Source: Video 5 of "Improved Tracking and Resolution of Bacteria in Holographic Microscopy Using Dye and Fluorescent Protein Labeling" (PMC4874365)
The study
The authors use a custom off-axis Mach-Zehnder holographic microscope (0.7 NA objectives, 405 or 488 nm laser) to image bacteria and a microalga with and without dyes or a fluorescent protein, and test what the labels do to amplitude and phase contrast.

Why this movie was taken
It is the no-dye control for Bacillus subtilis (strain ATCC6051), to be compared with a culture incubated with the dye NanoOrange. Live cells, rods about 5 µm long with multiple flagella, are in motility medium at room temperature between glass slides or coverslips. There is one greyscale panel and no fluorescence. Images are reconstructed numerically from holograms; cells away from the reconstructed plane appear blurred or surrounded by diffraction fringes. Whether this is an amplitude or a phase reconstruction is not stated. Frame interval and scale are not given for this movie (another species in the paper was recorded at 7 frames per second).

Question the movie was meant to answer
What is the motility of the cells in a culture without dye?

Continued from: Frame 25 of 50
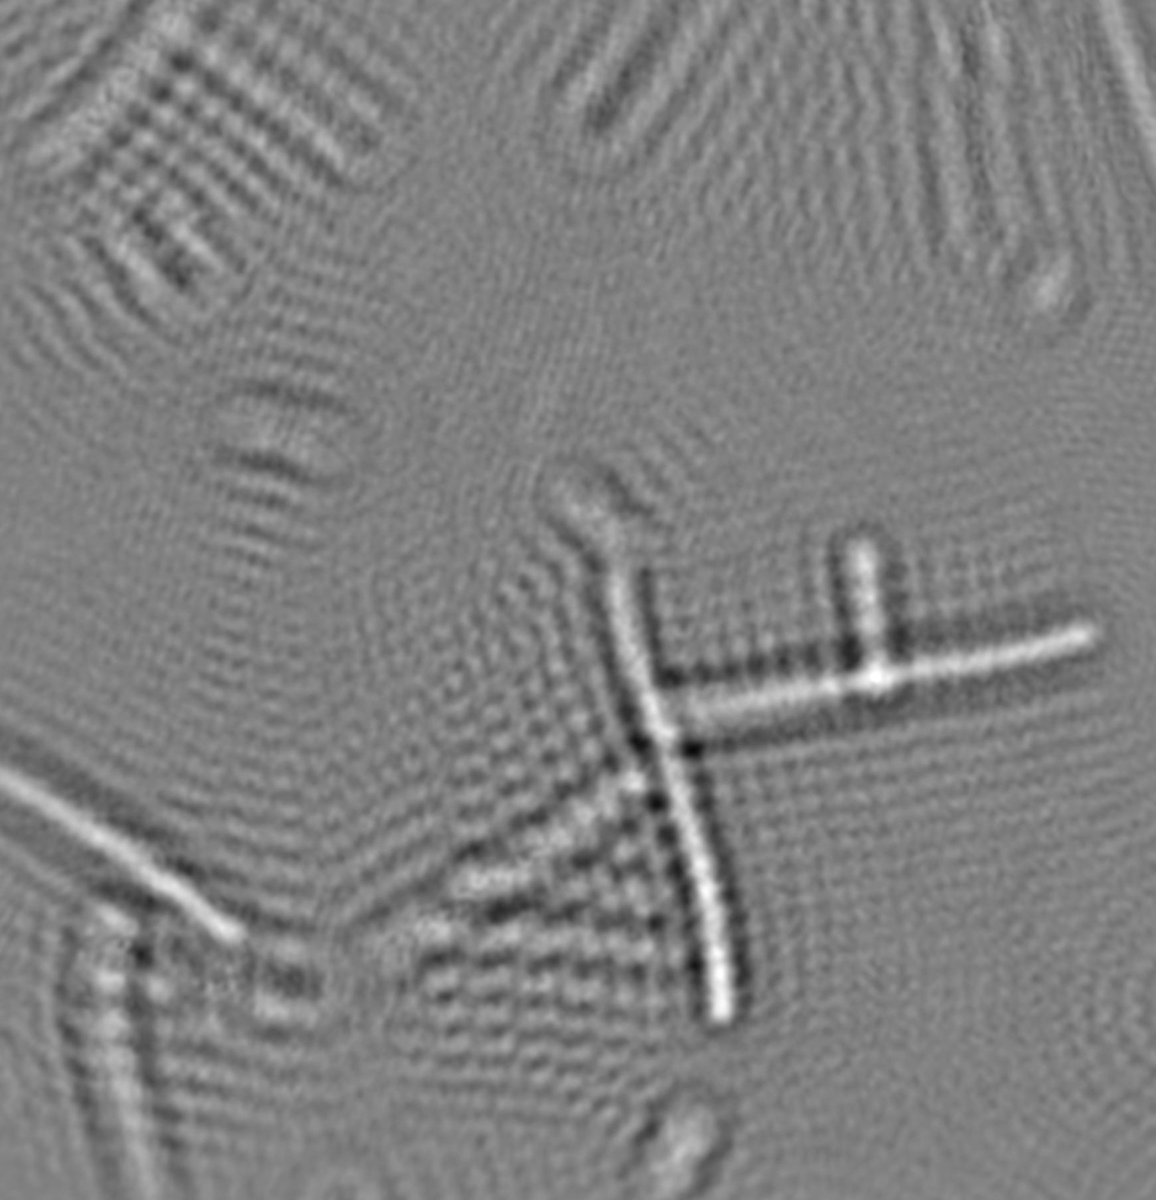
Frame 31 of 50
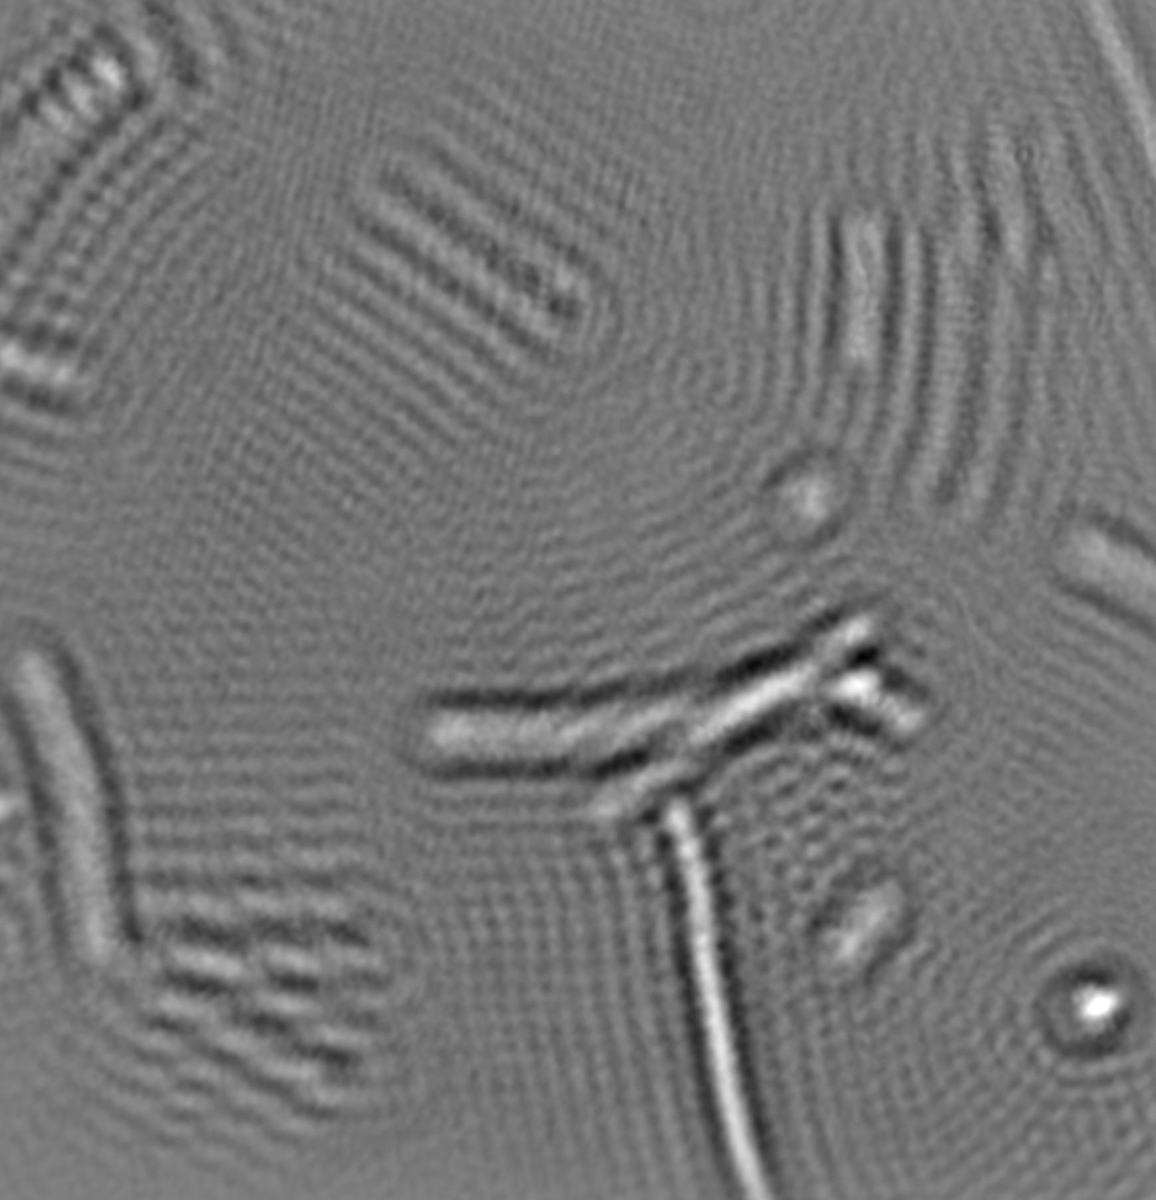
The undyed swimmers keep running with no clear tumble or stall, and crossings barely deflect them. The long body that entered from the right slides on while another, formerly defocused, comes into focus and crosses it the opposite way. They probably lie at different depths; the first body's broadened leading end suggests tilt. Overlap makes its rear hard to trace, so the short piece there may be a separate cell.

The central body moves steadily out of the field, bowing strongly, straightening and bowing again, while the departing chain's tail swings across its axis. Both support body roll. The short rod covers just over two body lengths on a nearly straight course, then blurs as it changes depth.

Several compact cells also travel about two short-rod lengths in different directions, so small projected bodies are not necessarily stuck or end-on; many are probably short or oblique swimmers. The short rod still leads the two long bodies, but the crossing body nearly keeps pace with it, weakening any simple link between length and speed.

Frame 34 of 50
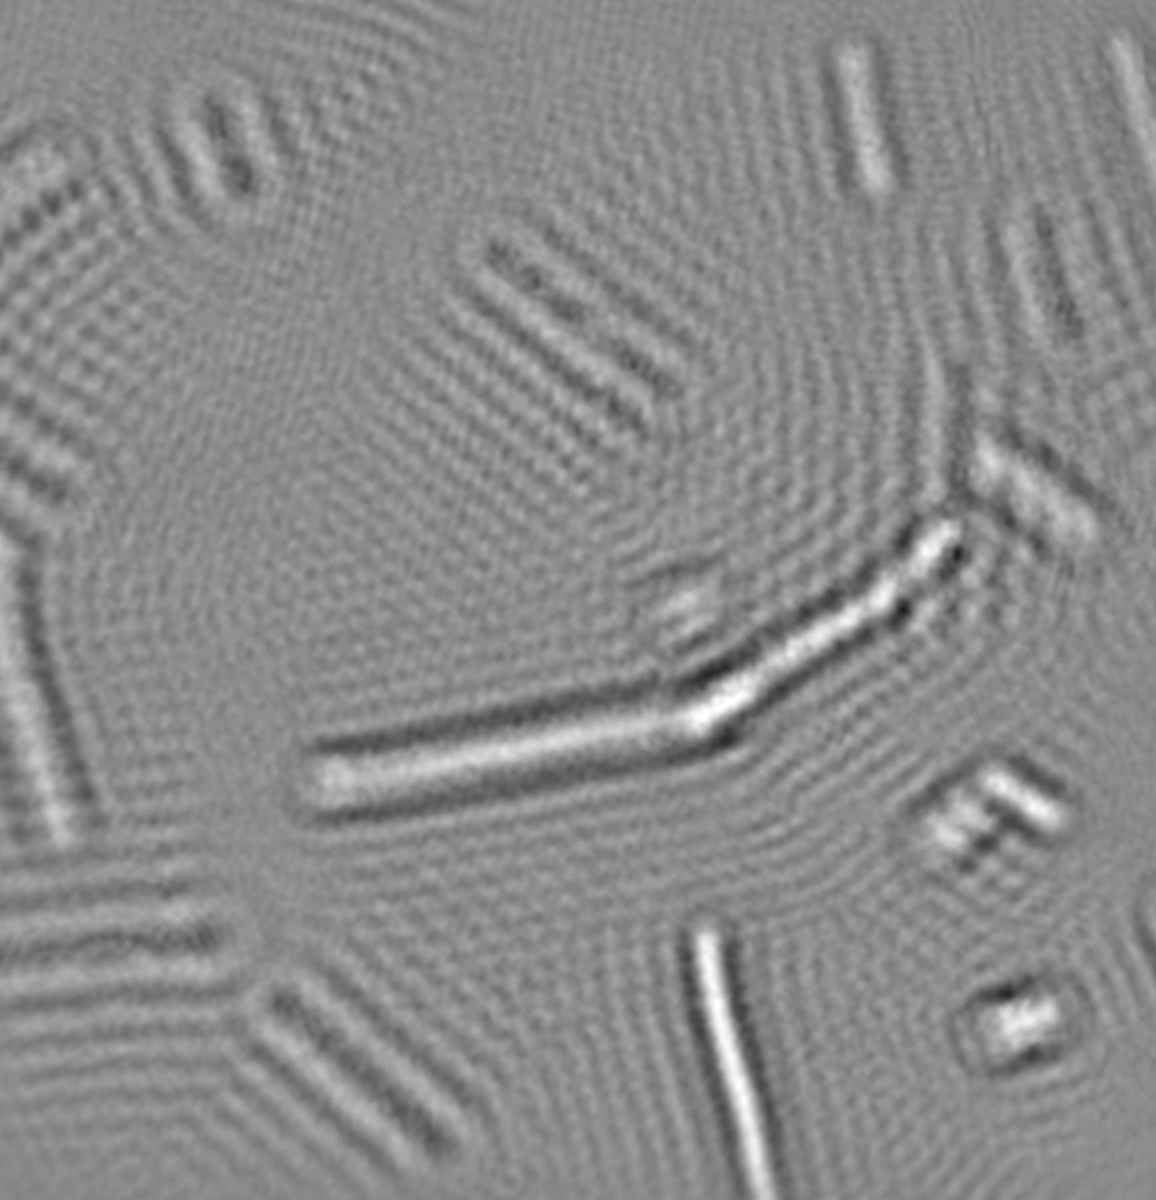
The undyed cells keep running. Their crossings are resolving, which shows that several odd shapes were superposed swimmers. The crossing long body has kept its length and slid off the one that entered from the right, while that one moves on the opposite way. The two now lie nearly end to end and look like a single kinked chain, but they are probably separate bodies at different depths. The short piece at that overlap was also a separate cell: it has swum clear by about a body length, in neither long body's direction.

Two defocused rods superposed at the lower left have likewise parted and head different ways, again unlike bulk flow. The central body continues out of the field, less bowed, as rolling would produce. The nearly end-on cell at the lower right advances by more than half a short-rod length roughly along its projected axis and now looks longer, so it is probably swimming obliquely while tilting toward the focal plane.

A short rod near the top advances about a body length and sharpens, turning only slightly. Long bodies cover similar projected distances, about two-thirds as far, so both forms are propelled. No clear tumble appears.

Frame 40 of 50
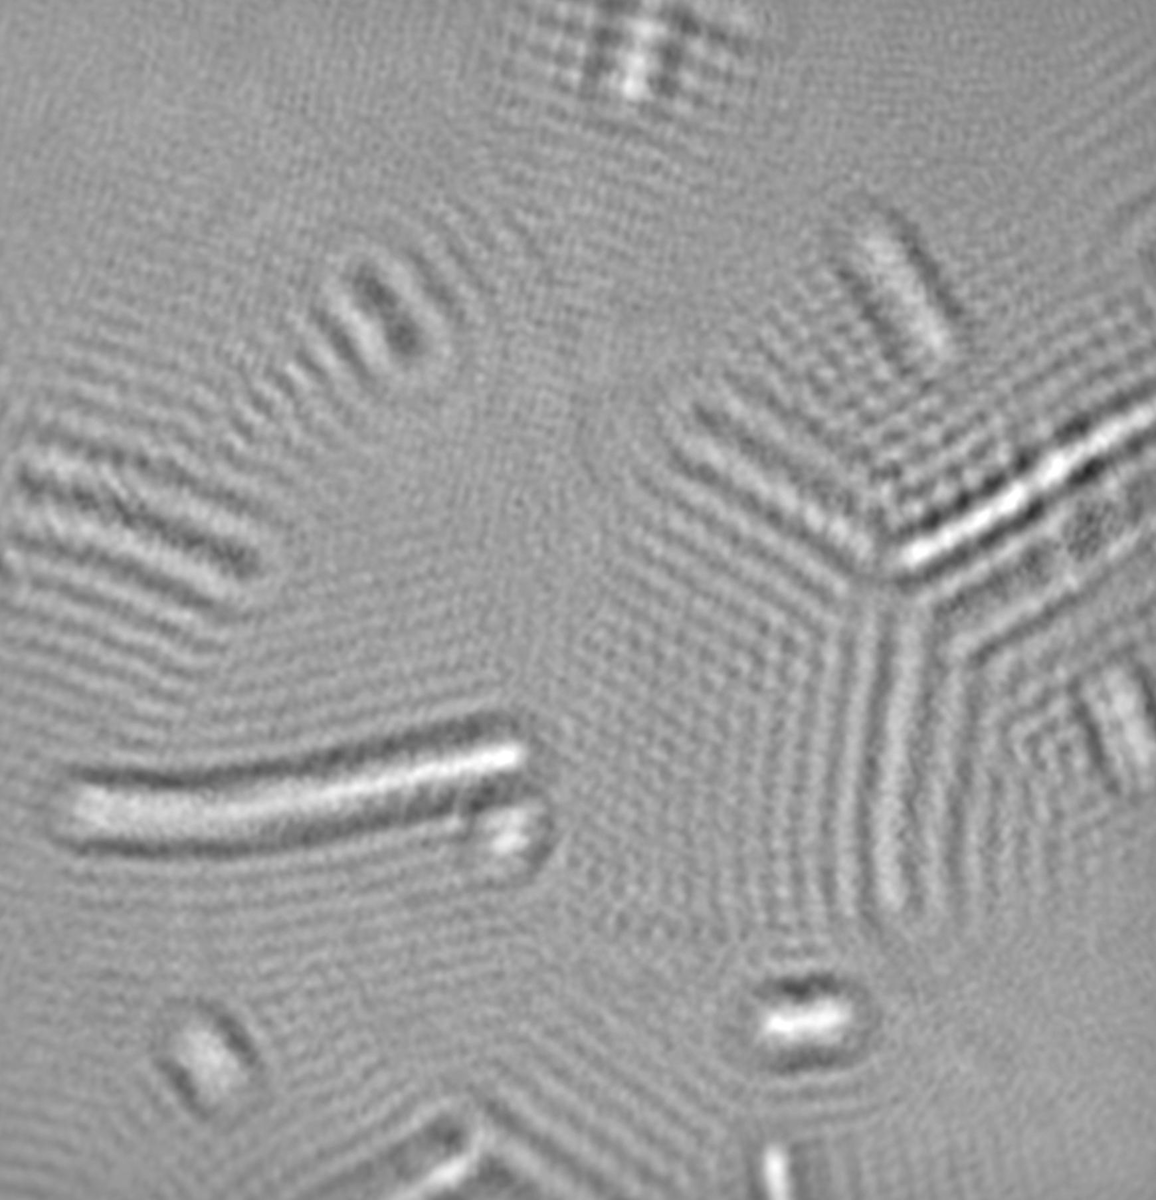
The undyed cells keep running at surprisingly similar projected paces whatever their length. Both long bodies, the departing central swimmer, the defocused long rod above them and several short cells each advance about one and a half to two short-rod lengths. In *E. coli*, extra flagella on longer cells offset their extra drag, so speed stays constant over a wide range of lengths (PMC11539103); the same may hold here, though unseen tilt adds uncertainty.

The two long bodies that lay end to end draw steadily apart along their own axes, supporting separate swimmers rather than one kinked chain. The left one reverses its bow, again suggesting roll, while a compact cell crosses its rear end and emerges on the other side without visibly deflecting it, probably at another depth.

The lower-right cell swims on roughly along its projected axis, sharpening and lengthening as it comes into the plane; its latest step veers by about 60 degrees, sideways to the body, as wobble or a beginning turn would do. The short piece that came out of the overlap holds its axis and leaves the field, while a defocused short rod near the departing long body's upper end turns about 20 degrees gradually, more like a curved run than a tumble. No clear tumble appears.

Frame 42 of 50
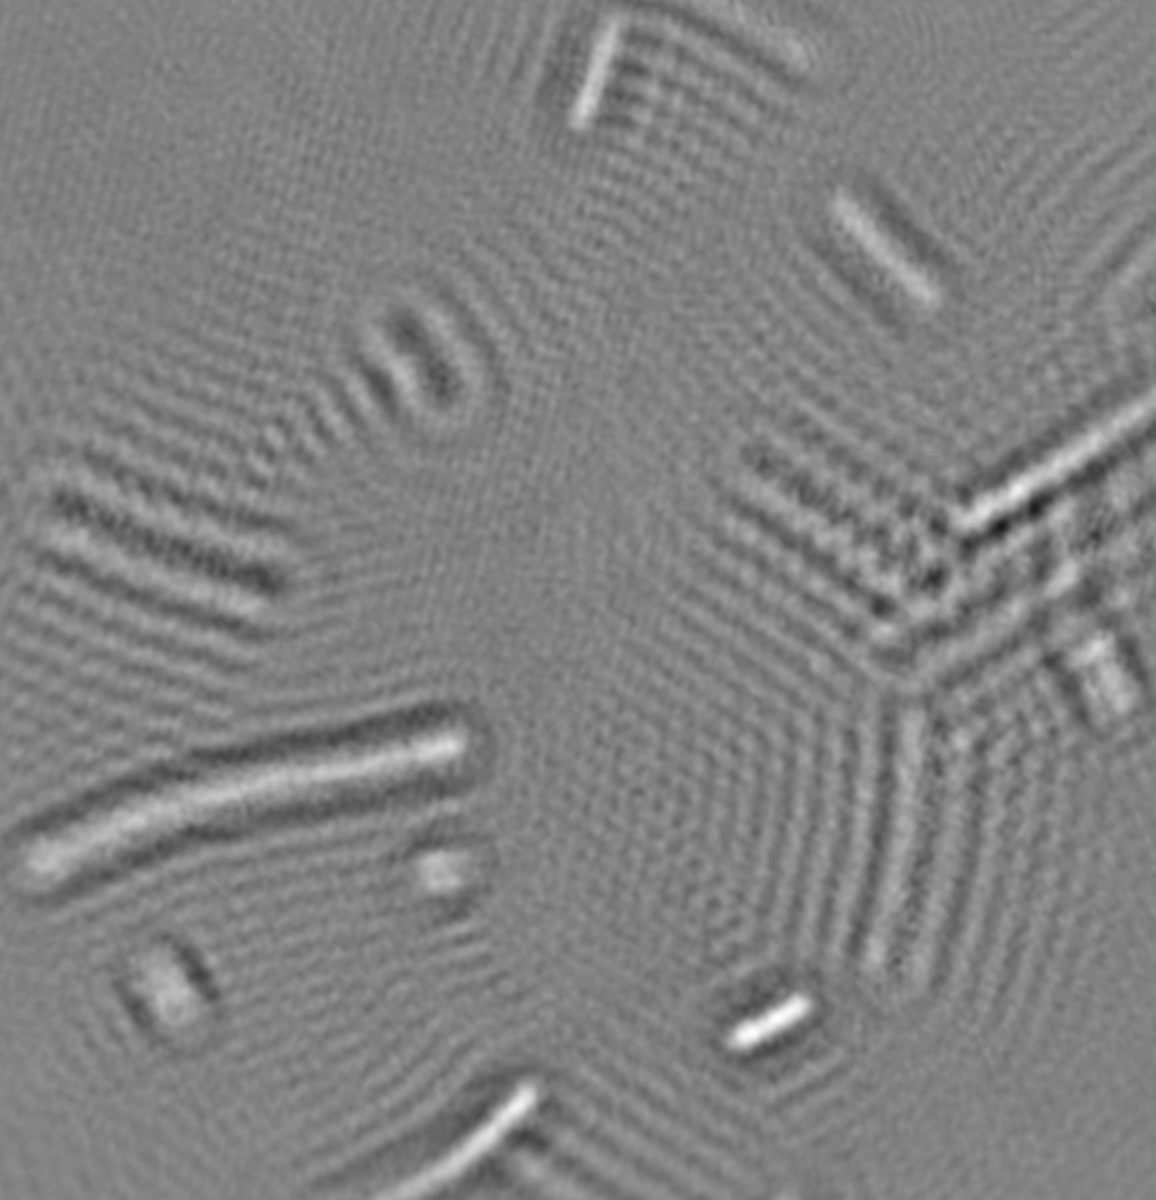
The undyed cells keep swimming, and the left long body shows body roll again: its bow reverses from one side to the other while the same end leads and its length barely changes. Frame 41 repeats frame 40, so the reversal takes a single step. A fixed curve turned through about half a revolution, probably by counter-rotation against the flagella, fits better than active flexing. Its former neighbour withdraws along its own axis in the opposite direction. Both advance about half a short-rod length, as do several short cells, so their similar projected pace persists.

The compact cell that crossed the long body's rear now swims clear at an angle, further evidence that they were not attached. The bright short rod at lower right swings its axis by about 20 degrees while advancing only about 0.4 body length, back on its former course. This is more abrupt than the earlier gradual turns and may be wobble or a small tumble; later frames are needed to tell. At the top, a rod sharpens as it moves toward the focal plane, so motion through depth continues.

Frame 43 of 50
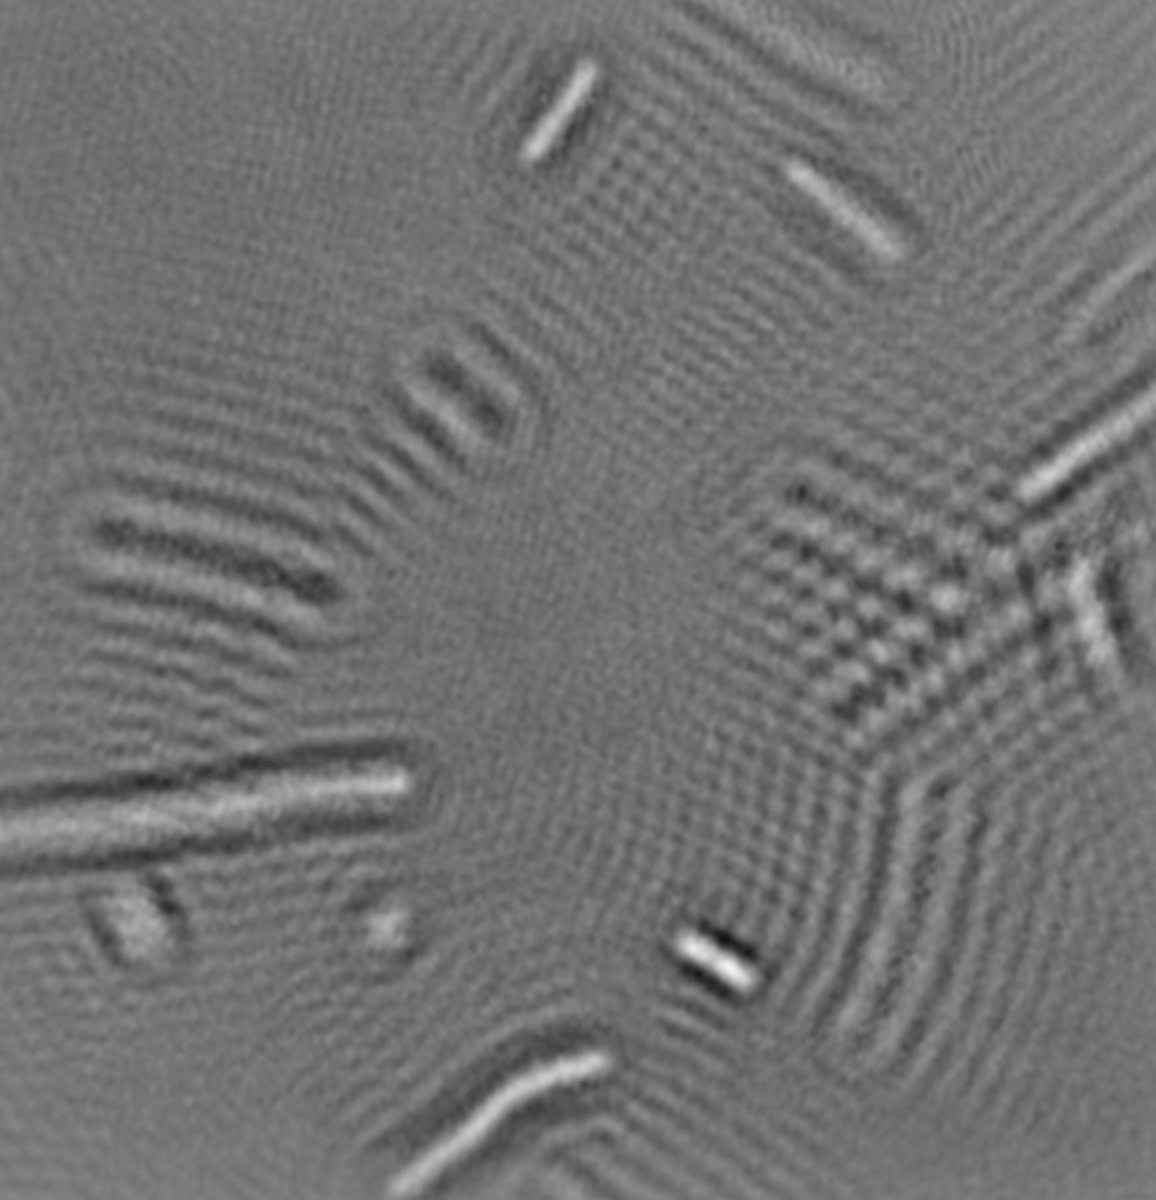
The bright short rod at lower right has reoriented, and a tumble is the leading explanation. Its axis swings by about 60 degrees in one frame, back past its former line and so opposite in sense to the smaller swing I flagged. It moves nearly a body length, mostly sideways to its old axis but within about 20 degrees of the new one. A brief motor switch that loosens and re-forms the flagellar bundle could reset its heading this way. Swinging first one way and then the other would also suit wide wobble; a lasting new course would settle it. A larger turn the other way between frames cannot be excluded.

Its neighbours mostly keep running, so this looks like one cell's event rather than a shared disturbance. The left long body leaves with the same end leading, its bow much flatter, as roll would produce. A long body entering at the bottom advances tip first and shows a clear bend; a fixed kink rolling into view is likely. Of the two compact cells, one approaches the departing body while the other continues away, again unlike bulk flow.

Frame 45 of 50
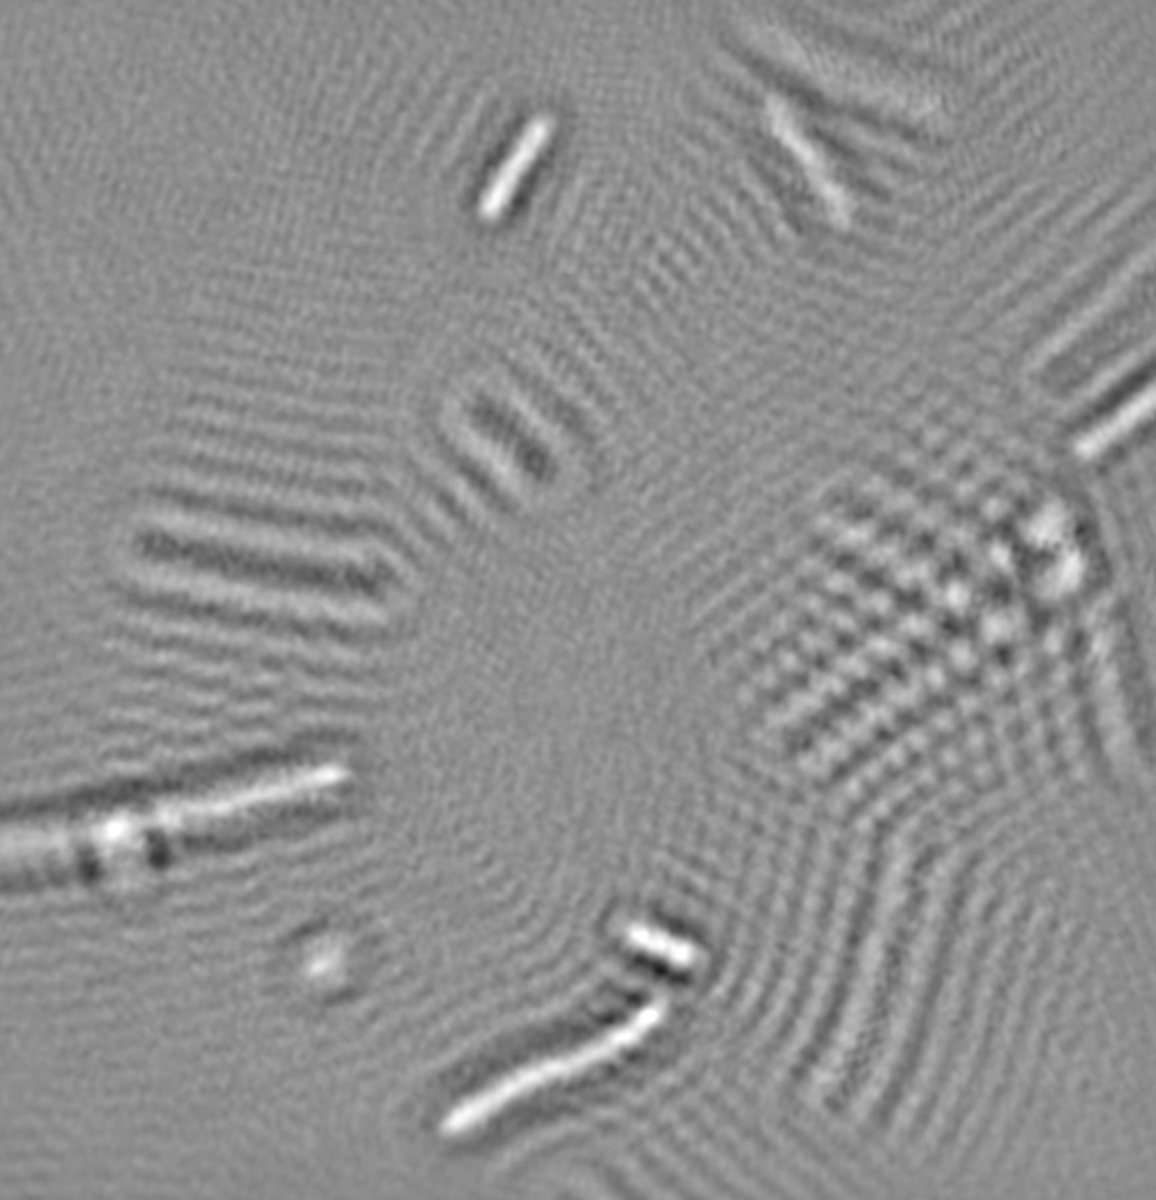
The bright short rod is running on its new heading, which favours a tumble over wobble alone. Its axis changes by only about 10 degrees, and it travels about 0.7 body length, mostly along that axis. Its flagellar bundle has probably re-formed, although its path lies about 30 degrees flatter than in the step before, so some wobble persists. Frame 44 repeats frame 43, so a single step is a short test of the new course.

The long body from the bottom swims tip first toward that rod. It is now wholly in view at nearly three times the rod's length, and its leading part has swung to bend the opposite way. Body roll again explains this, although the slight S-shape means there may be more than one fixed bend. A gap still separates the two, so no collision has occurred.

The approaching compact cell now overlaps the departing long body, which keeps its course; whether they touch is unresolved. The upper-right rod turns about 20 degrees while advancing, probably by a curved run or wobble. The other cells swim on in differing directions.

